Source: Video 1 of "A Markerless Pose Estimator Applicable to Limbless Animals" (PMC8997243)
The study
The authors present LACE, a MATLAB tracker that finds an animal's contour and builds a body mid-line (pseudo-skeleton) from it, without markers. They test it on crawling Drosophila larvae and swimming adult zebrafish.

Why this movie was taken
It illustrates the larval tracking. The file has no descriptive caption; the panel label reads Canton S, a wild-type strain. Larvae in the study were single wandering third instars on 1% agar, imaged by an FTIR assay at 34 frames per second, with the stage moved by hand to follow them. Left: larva with overlays: animal hull (solid green), central body (dashed green), center of mass (green circle), central line (dashed dark blue), inner line (light blue with dots), gut center (red star) and gut boundary (dashed red). Right, top to bottom against time (0-16 s): waveFinder (arbitrary units; not explained in the paper), curvature (spelled "curveture"; arbitrary units), eccentricity, and inner length (mm). In the paper's matching figure, grey shading marks periods classed as turning. No scale bar; playback speed is not stated.

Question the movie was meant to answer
Can the tracker follow the larva's outline and mid-line, and how do body length and shape change as it crawls?

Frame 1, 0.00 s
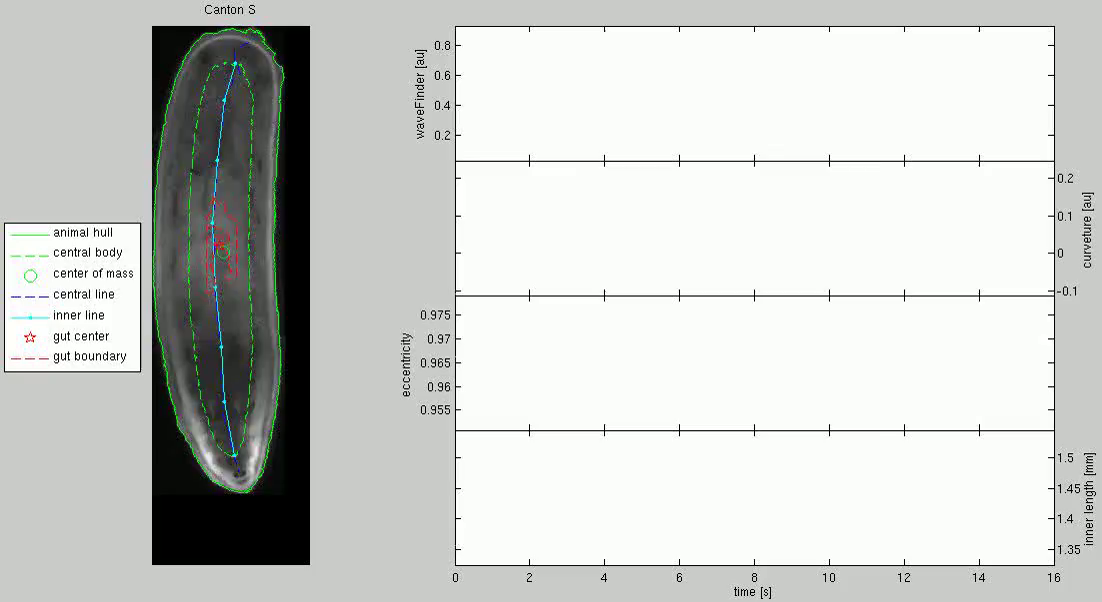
The animal is a wandering third-instar Drosophila larva, a limbless crawler built as a fluid-filled tube. Segmental longitudinal and transverse muscles pull on a soft cuticle, and haemolymph pressure carries the force because there is no rigid skeleton. From other work, segmental motor circuits in the ventral nerve cord drive forward crawling as a contraction wave running from tail to head, at about 0.09 s per segment and one stride per 1.07 s in third instars [PMC9199175]. Turns instead come from uneven left-right contraction, mostly in anterior segments [PMC3156121]. Body length should therefore report the peristaltic cycle and mid-line curvature should report bending, which is what the tracker is about to test.

The larva now lies almost straight, with only a shallow bow in its mid-line, so it is not in a sharp turn. The narrow end with a small dark structure at its tip is probably the head with its mouth hooks, and the blunt end the tail. The flanks near the narrow end scatter the most light; in FTIR this probably reflects close contact with the agar. The tracked gut region sits mid-body, near the centre of mass. The traces are still empty, so one posture cannot tell whether the larva is at the long or short point of its cycle, or whether a wave is under way.

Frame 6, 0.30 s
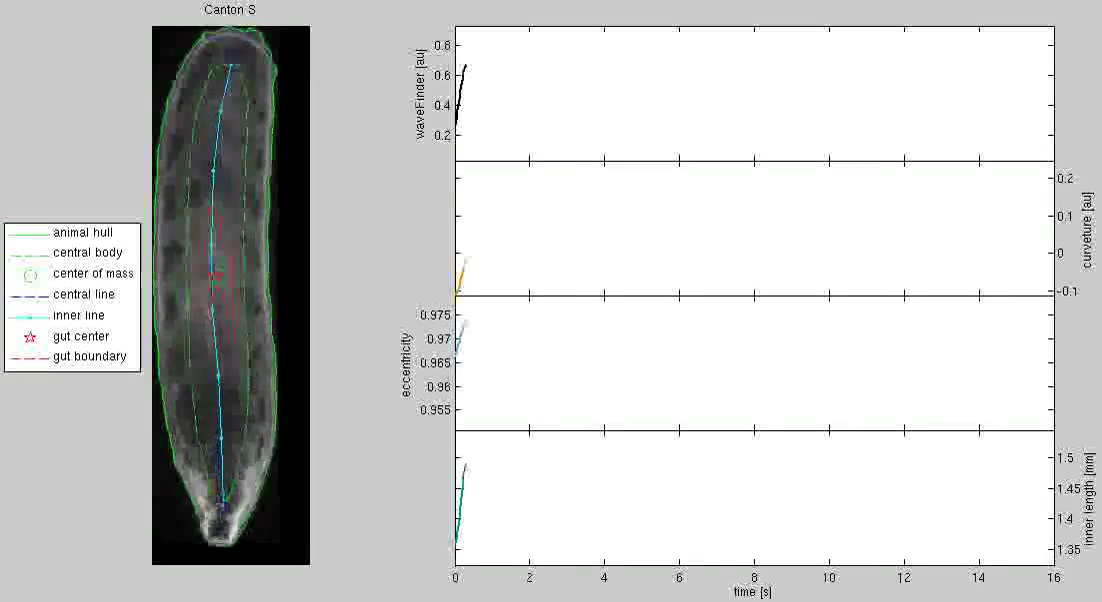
The larva is in an extension phase: its head end reaches forward relative to the tail, stretching and straightening the body. Inner length climbs from about 1.36 to 1.49 mm in 0.3 s, so the starting posture was near the short phase of the crawling cycle. The front end first rounds out, then shoots forward and narrows into a snout, with most of that reach in the last 0.1 s. Probably the anterior segments relax after contracting, and haemolymph displaced by muscle behind pushes the head out.

The body becomes slightly slimmer, as expected of a fluid-filled tube, and eccentricity rises with it. Evenly spaced dark patches darken along the flanks in many segments at about the same time. In other work, lateral transverse muscles contract together in most abdominal segments between waves [PMC10409504], so these patches may be those muscles dimpling the flank; stretched cuticle losing agar contact would look similar.

Curvature moves from about -0.1 toward zero as the bow straightens, so this is elongation without a turn. The gut shifts headward roughly in proportion to body length. The view follows the larva, so I cannot tell whether the tail moved over the agar, and no travelling contraction is visible yet.

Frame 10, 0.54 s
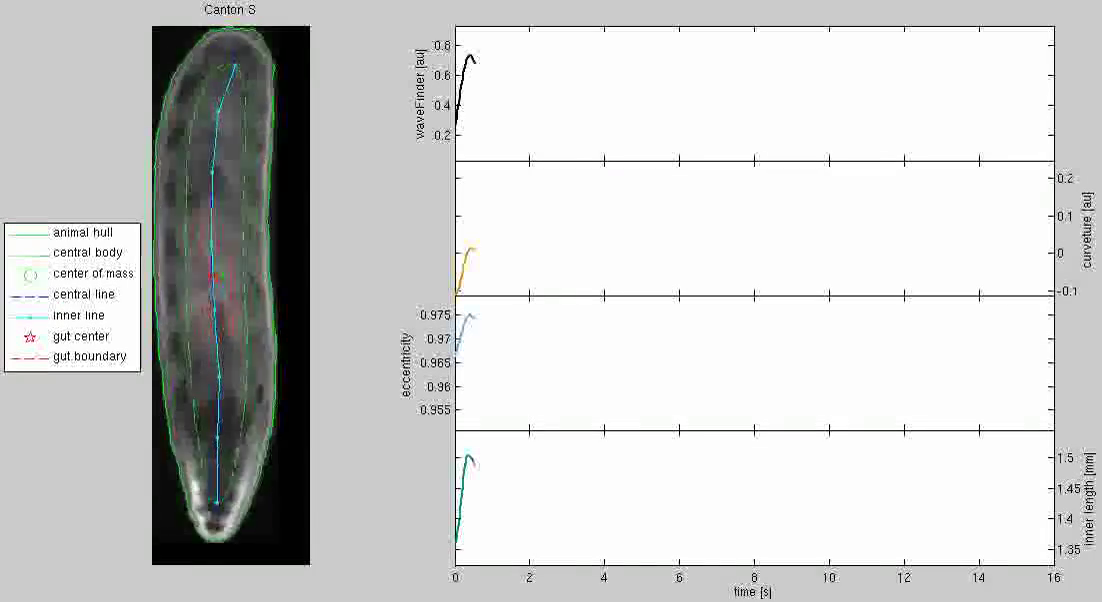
The larva ends its extension and begins to shorten. Inner length peaks near 1.50 mm at about 0.35-0.4 s, then slips to roughly 1.48-1.49 mm, and eccentricity levels off and dips slightly with it. The turnaround starts at the head: the narrow snout wavers sideways, then withdraws within about 0.06 s, leaving a blunt, rounded front. By 0.54 s the front has pushed out slightly again, with the dark structure, probably the mouthparts, visible at its tip.

Head-retractor muscles probably pull the soft head back into the thorax. In other work, larvae plant their mouth hooks around this phase to anchor the front while the rear is drawn up, but anchoring is not resolved here, and a brief probing movement would look similar.

Curvature settles just above zero, so the small sideways head movement does not become a turn. WaveFinder peaks near the length maximum, suggesting it follows the crawling cycle. No contraction can yet be followed along the body wall.

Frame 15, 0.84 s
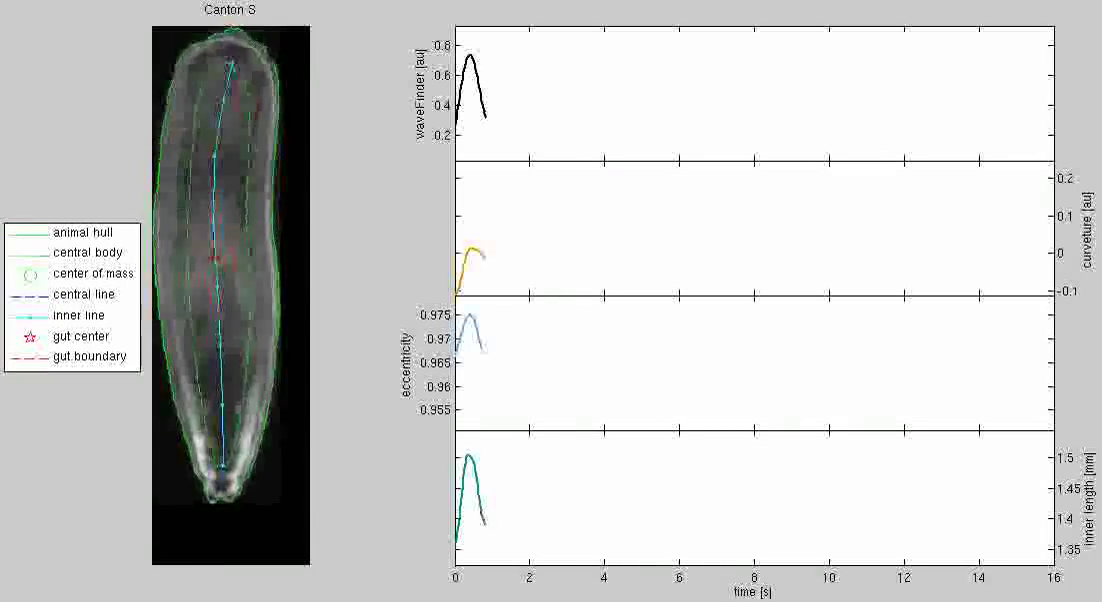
The larva is now in the shortening half of its crawling cycle, and a contraction wave is beginning to move along its body wall. Inner length falls from about 1.49 to 1.39 mm, fastest before about 0.72 s and then more slowly, bringing it close to the 1.36 mm at the start.

The flank patches fade, and a shallow waist forms on one flank about a third of the way from tail to head. That is where segments shortened by longitudinal muscle would draw in one side, and it fits the rear part of a tail-to-head wave, though it has barely moved yet. The probable head retracts, and its tip changes from rounded to notched as soft lobes fold around the mouthparts. The opposite end broadens and squares off, fitting haemolymph displaced sideways by posterior contraction. Paired posterior spiracles could also look notched, so head-tail identity remains provisional.

The gut centre keeps nearly the same fractional position, so no visceral sliding is evident. Curvature stays near zero, so the waist is not part of a turn. WaveFinder falls to about 0.3 alongside length, strengthening their link.

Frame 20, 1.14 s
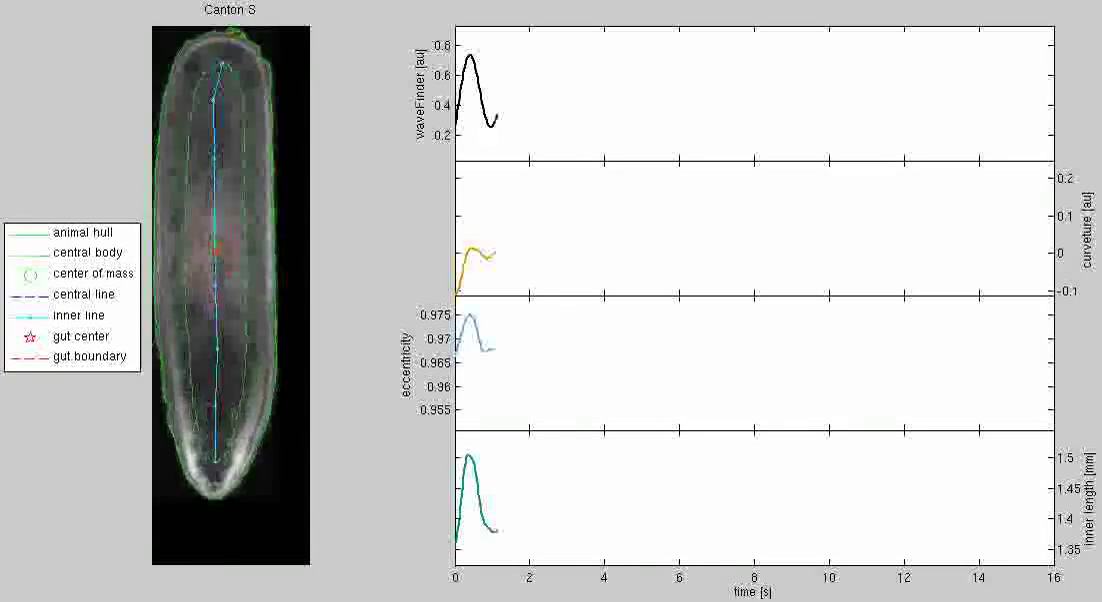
The contraction wave passes through mid-body as the larva reaches the short end of its crawling cycle and pauses there. Inner length eases from about 1.39 mm to a floor near 1.38 mm at about 1.05 s, then holds. Shortening took roughly 0.7 s, about twice as long as the extension.

The waist on one flank moves headward, from about a third to nearly half of the way along the body between 0.84 and 0.96 s, before it flattens out. This is the first visible sign of peristalsis travelling from tail to head. The front widens while the notched tip closes into a smooth, rounded cap, probably because retractors hold the mouthparts in while haemolymph pushed ahead of the wave fills the anterior segments. Curvature returns to about zero, leaving the body straight.

The pale mid-body patch also reacts to the wave. Its rear edge moves tailward by about 8% of body length near 0.96-1.08 s and then recovers. The tracked gut centre makes a matching tailward jump and headward drift, so part of that jump reflects a real change in the pale region, either gut movement or local brightening as segments shorten. WaveFinder turns upward near 0.95 s, before length recovers, so it does not simply copy length.

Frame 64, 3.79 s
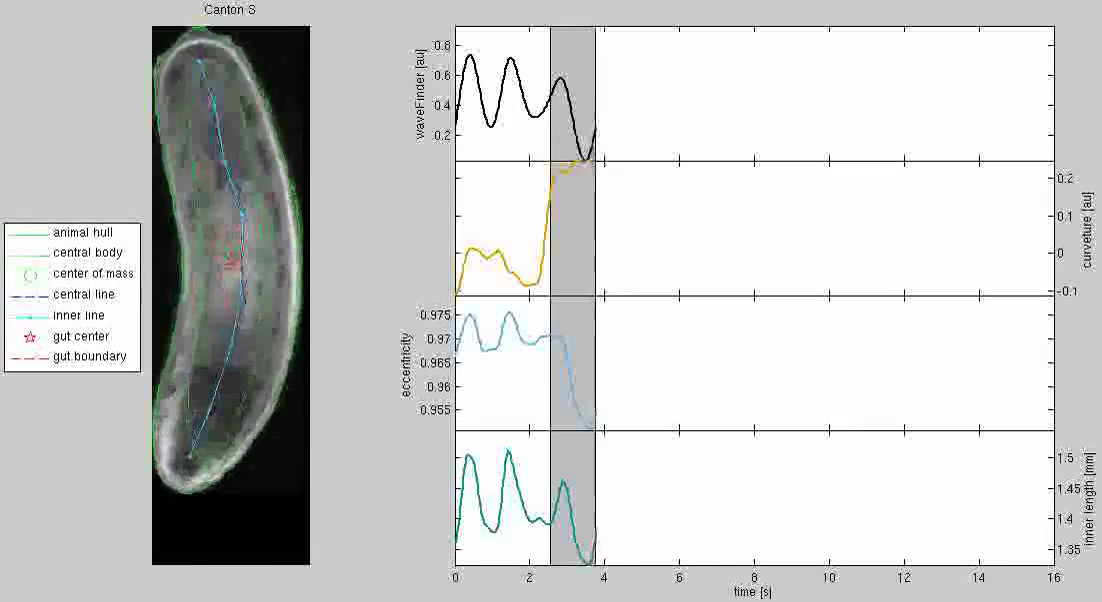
The larva stops its stride, sweeps its head from one side to the other and enters a turn, with its body in a C. It first makes a second stride, peaking near 1.51 mm about 1.05 s after the first, with its head angled slightly to one side and curvature dipping to about -0.08. From about 1.95 to 2.6 s it holds a short length near 1.39-1.40 mm. During that pause the head swings across to the other side and curvature passes 0.2. In thermotaxis, larvae likewise begin head sweeps after one peristaltic cycle ends, by uneven contraction of anterior segments [PMC3156121]; the same probably happens here.

Dark patches appear along both flanks by about 2.3 s and stay until about 3.1 s, roughly 0.8-0.9 s against about 0.5 s in the previous stride. If they mark transverse muscles active between waves, the larva has prolonged that interval while choosing a direction.

The head then reaches out along its new line, to 1.46 mm at 2.9 s, about 1.45 s after the last peak. As length falls to about 1.33 mm and begins recovering, the bend moves back from the front fifth of the body toward mid-body. Eccentricity drops only then, as the trunk is recruited. The notched tip reappears and rounds off again, so peristalsis continues through the bend.

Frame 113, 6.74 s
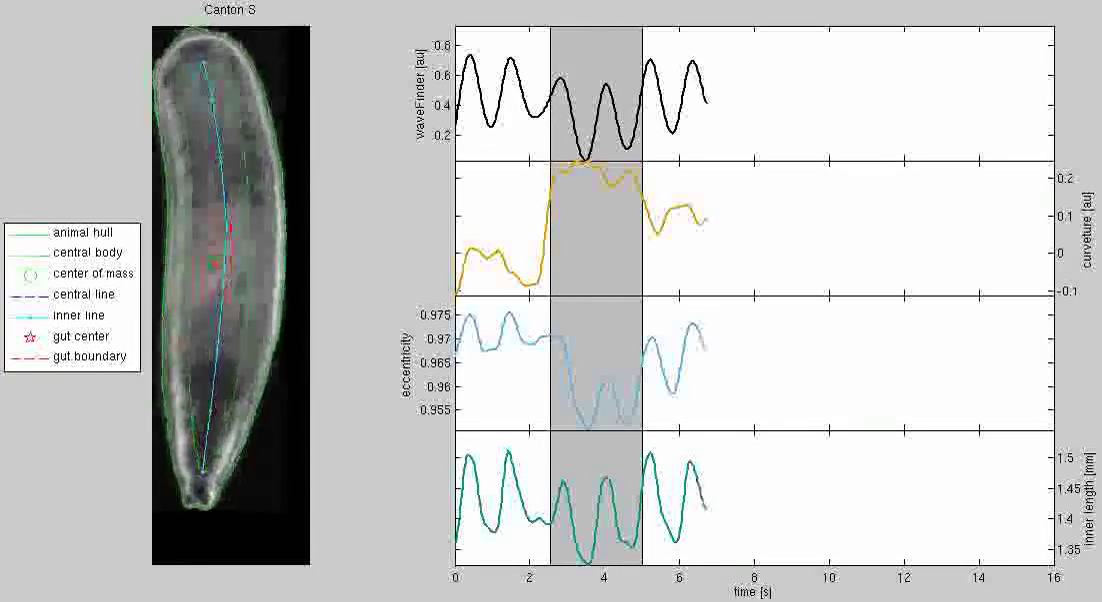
The larva crawls around its own bend: the head keeps the new direction and the curve slides back along the body toward the tail. The sharpest bend lies near mid-body at about 4.0 s, about 30% of the way forward from the tail by 4.3 s, and about 20% by 6.1-6.4 s. In thermotaxis, successive peristaltic waves push rear segments around the bend in the same way, until the tail lines up with the head after 3-4 waves for a small turn [PMC3156121].

The strides do not stop. Length peaks at about 2.9, 4.05, 5.2 and 6.3 s, some 1.15 s apart, so the long gap before 2.9 s was a single delay on entering the turn. The two strides made in the deep C peak near 1.46-1.47 mm and later ones recover to about 1.50 mm, perhaps because a strongly bent body stretches less or because the mid-line is harder to measure.

In each shortening a waist on the concave flank now plainly travels headward, for example from a third to just over half of the body length between 5.6 and 5.9 s, or roughly 0.1 s per segment. This is probably the peristaltic wave pulling in that flank. The head repeats its sequence of rounded cap, thrust and notched tip. The patches are nearly absent on the concave flank while the C is deep and return there as the body straightens.

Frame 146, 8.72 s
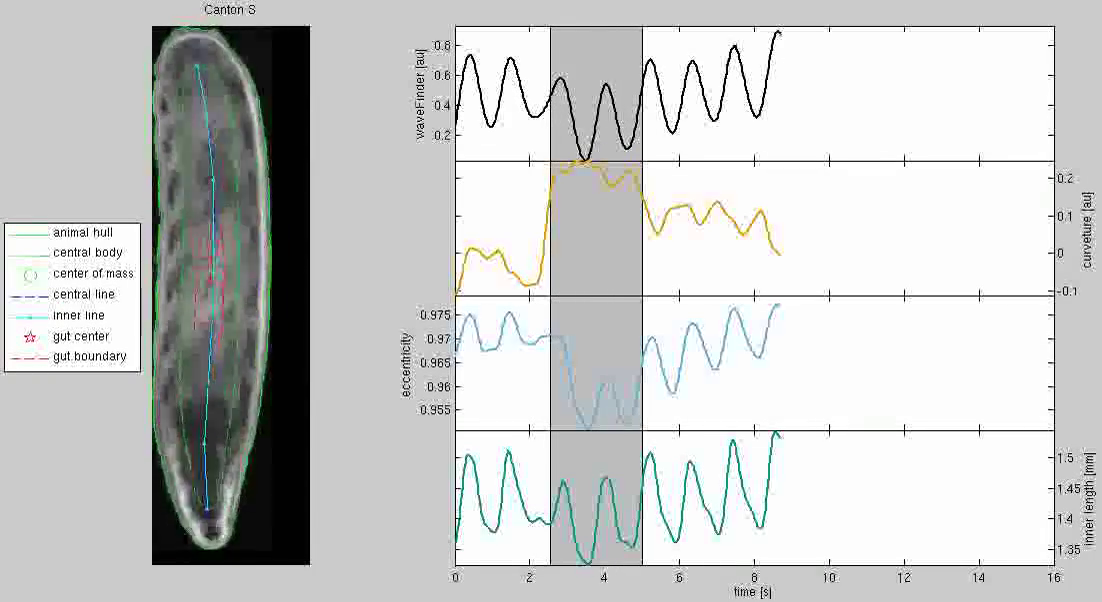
The larva completes two more strides on the same roughly 1.15 s beat, reaching further each time while the last of the bend leaves through its rear end. Length peaks climb from about 1.49 to 1.53 and then 1.54 mm, and the short ends also lengthen slightly. Each extension takes about 0.4 s and each shortening about 0.75 s. The 1.53 mm peak exceeds the pre-turn strides although the rear is still bowed, so a mild bend does not by itself limit stretch.

Curvature rises to about 0.12-0.14 at each short phase and falls with extension, this time to zero. Each rise coincides with a waist on the concave flank moving headward through the front half of the body. The rise is therefore mostly the contraction wave passing along a flank that pulls in further than the other, not a fresh turn.

Regular dark patches along both flanks become prominent in the last extension, strongest on the formerly concave side. They appear in most segments within about 0.1 s of one another, which fits synchronous transverse-muscle contraction between waves [PMC10409504] better than a wave; a slight body roll could explain why one flank shows them more.

The head again notches during shortening, rounds at minimum length, then thrusts forward.

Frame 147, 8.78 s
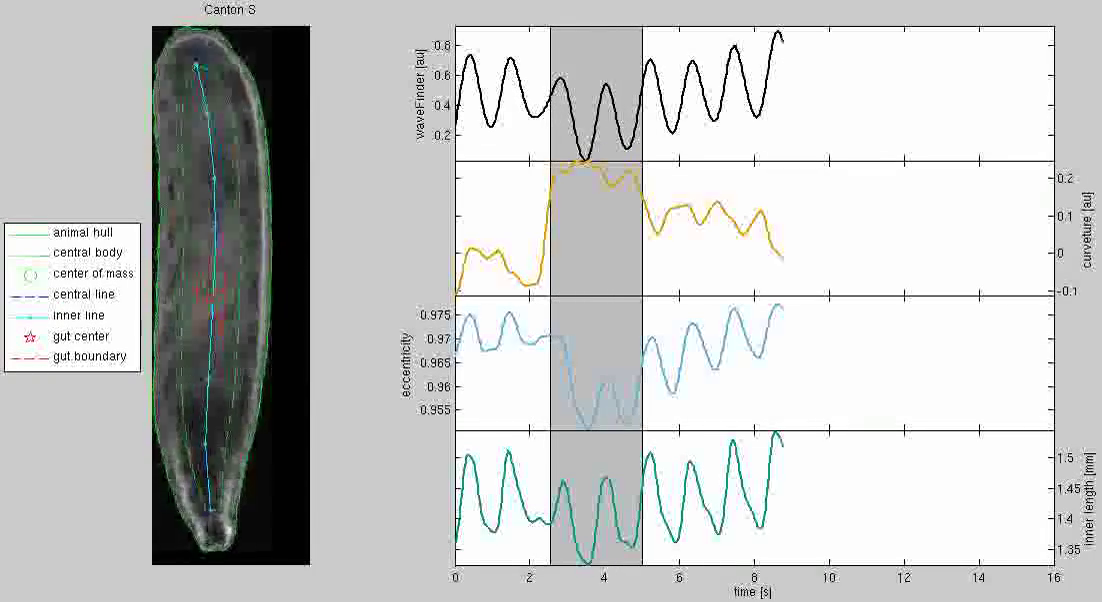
The larva has just passed its longest reach and is starting to shorten. Inner length slips from about 1.535 to 1.52 mm while waveFinder falls from 0.89 to 0.82, turning over almost together as in earlier strides. Eccentricity has only levelled off, so the trunk is still slim, and the first visible shape change is at the head. The rounded snout flattens into a blunt, faintly notched tip with a slight neck behind it, probably as head retractors begin folding the soft lobes around the mouthparts.

Curvature drifts just below zero, so the overall bend is gone, but this is too small to call a turn the other way.

The pale mid-body patch fades and the tracked gut region shrinks toward its headward half. The gut could not lose that much length in 0.06 s. The whole body dims by almost a third at once, from tail to head, and similar brief dips came at about 1.44, 7.76 and 8.54 s. Loss of agar contact should follow the segments, so this is more likely an imaging effect that lowers the contrast the gut tracker relies on.

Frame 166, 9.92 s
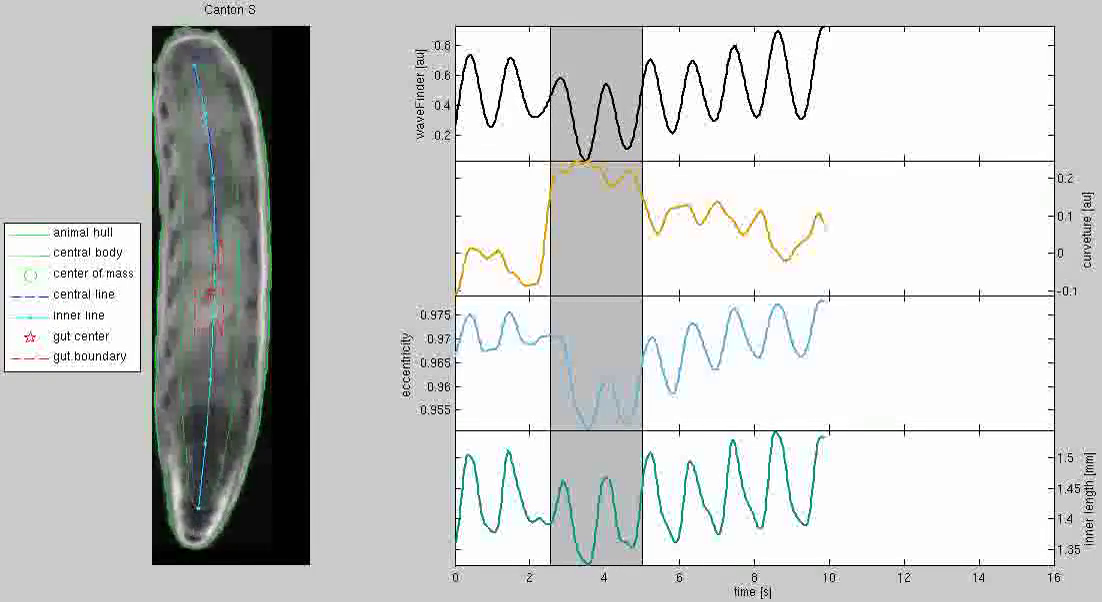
The larva completes another forward stride, with a clear contraction wave and a brief sideways head sweep. Inner length falls to about 1.39 mm near 9.35 s, then climbs within about 0.4 s to a plateau near 1.53 mm; the beat remains close to 1.15 s. A deep waist on the concave flank moves headward from about a third to nearly half of the body length between 9.0 and 9.4 s, and the front widens after it. This is probably the peristaltic wave shortening that flank more than the other, pushing haemolymph ahead of it.

The head stays notched early in shortening, rounds off at minimum length, then thrusts out and hooks toward the concave flank by 9.74 s. By 9.92 s it has drawn back slightly to a smooth tip while the trunk remains long. A similar small withdrawal came early in the plateau of several earlier strides, so it is probably part of placing or probing with the mouthparts rather than the start of shortening.

Curvature climbs from just below zero to about 0.1 through late shortening and extension, first with the waist and then with the hooked head, and eases to 0.08. Stronger contraction of anterior muscles on one side probably aims the head, but the bend stays well below the earlier turn's 0.2.

Dark patches along the flanks fade during shortening and return with extension. The pale mid-body patch also returns, supporting a temporary contrast loss.

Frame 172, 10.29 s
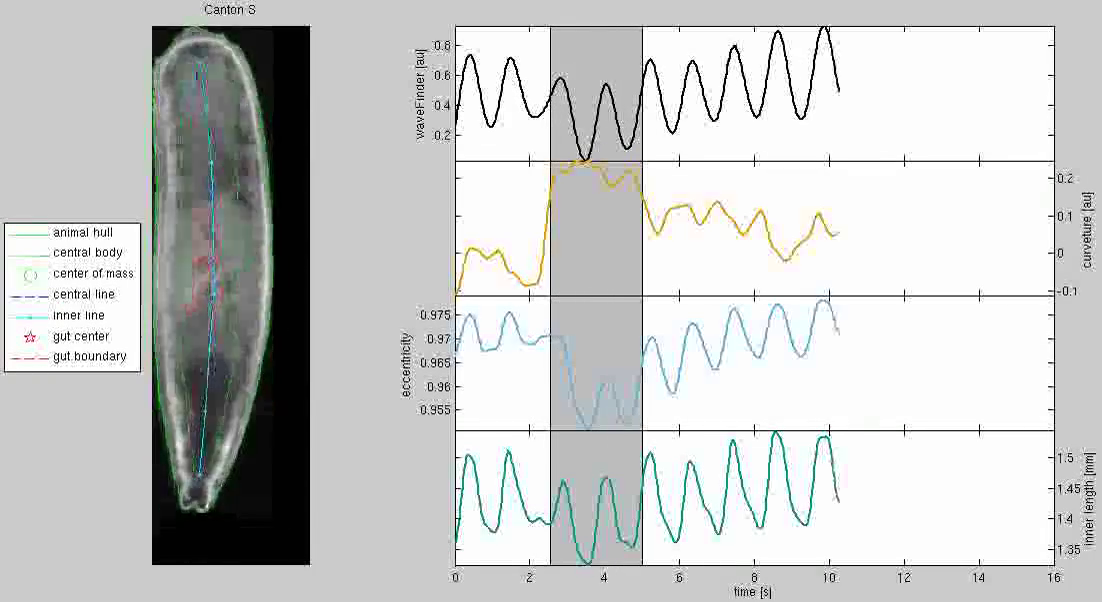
The larva finishes its reach and enters the contraction half of the stride. The head pushes out once more around 9.98-10.05 s before withdrawing, so this stride had two reaches on one plateau. The same withdraw-and-reach was seen near 0.5, 4.1, 5.2 and 8.8 s, so it is a common part of this larva's stride, perhaps a probe or a placement movement of the mouthparts.

Length then falls quickly, from about 1.53 to 1.43 mm, with waveFinder and eccentricity falling too. The head narrows behind its tip and folds into two lobes around a notch, while the tail end broadens and squares off. Longitudinal muscles are probably shortening the rear segments while haemolymph widens the trunk. The flanks behind the head brighten, perhaps through firmer agar contact as the front anchors, although slippage cannot be judged.

Flank patches fade again with the onset of shortening. Curvature eases to about 0.05, so the head sweep does not become a turn.

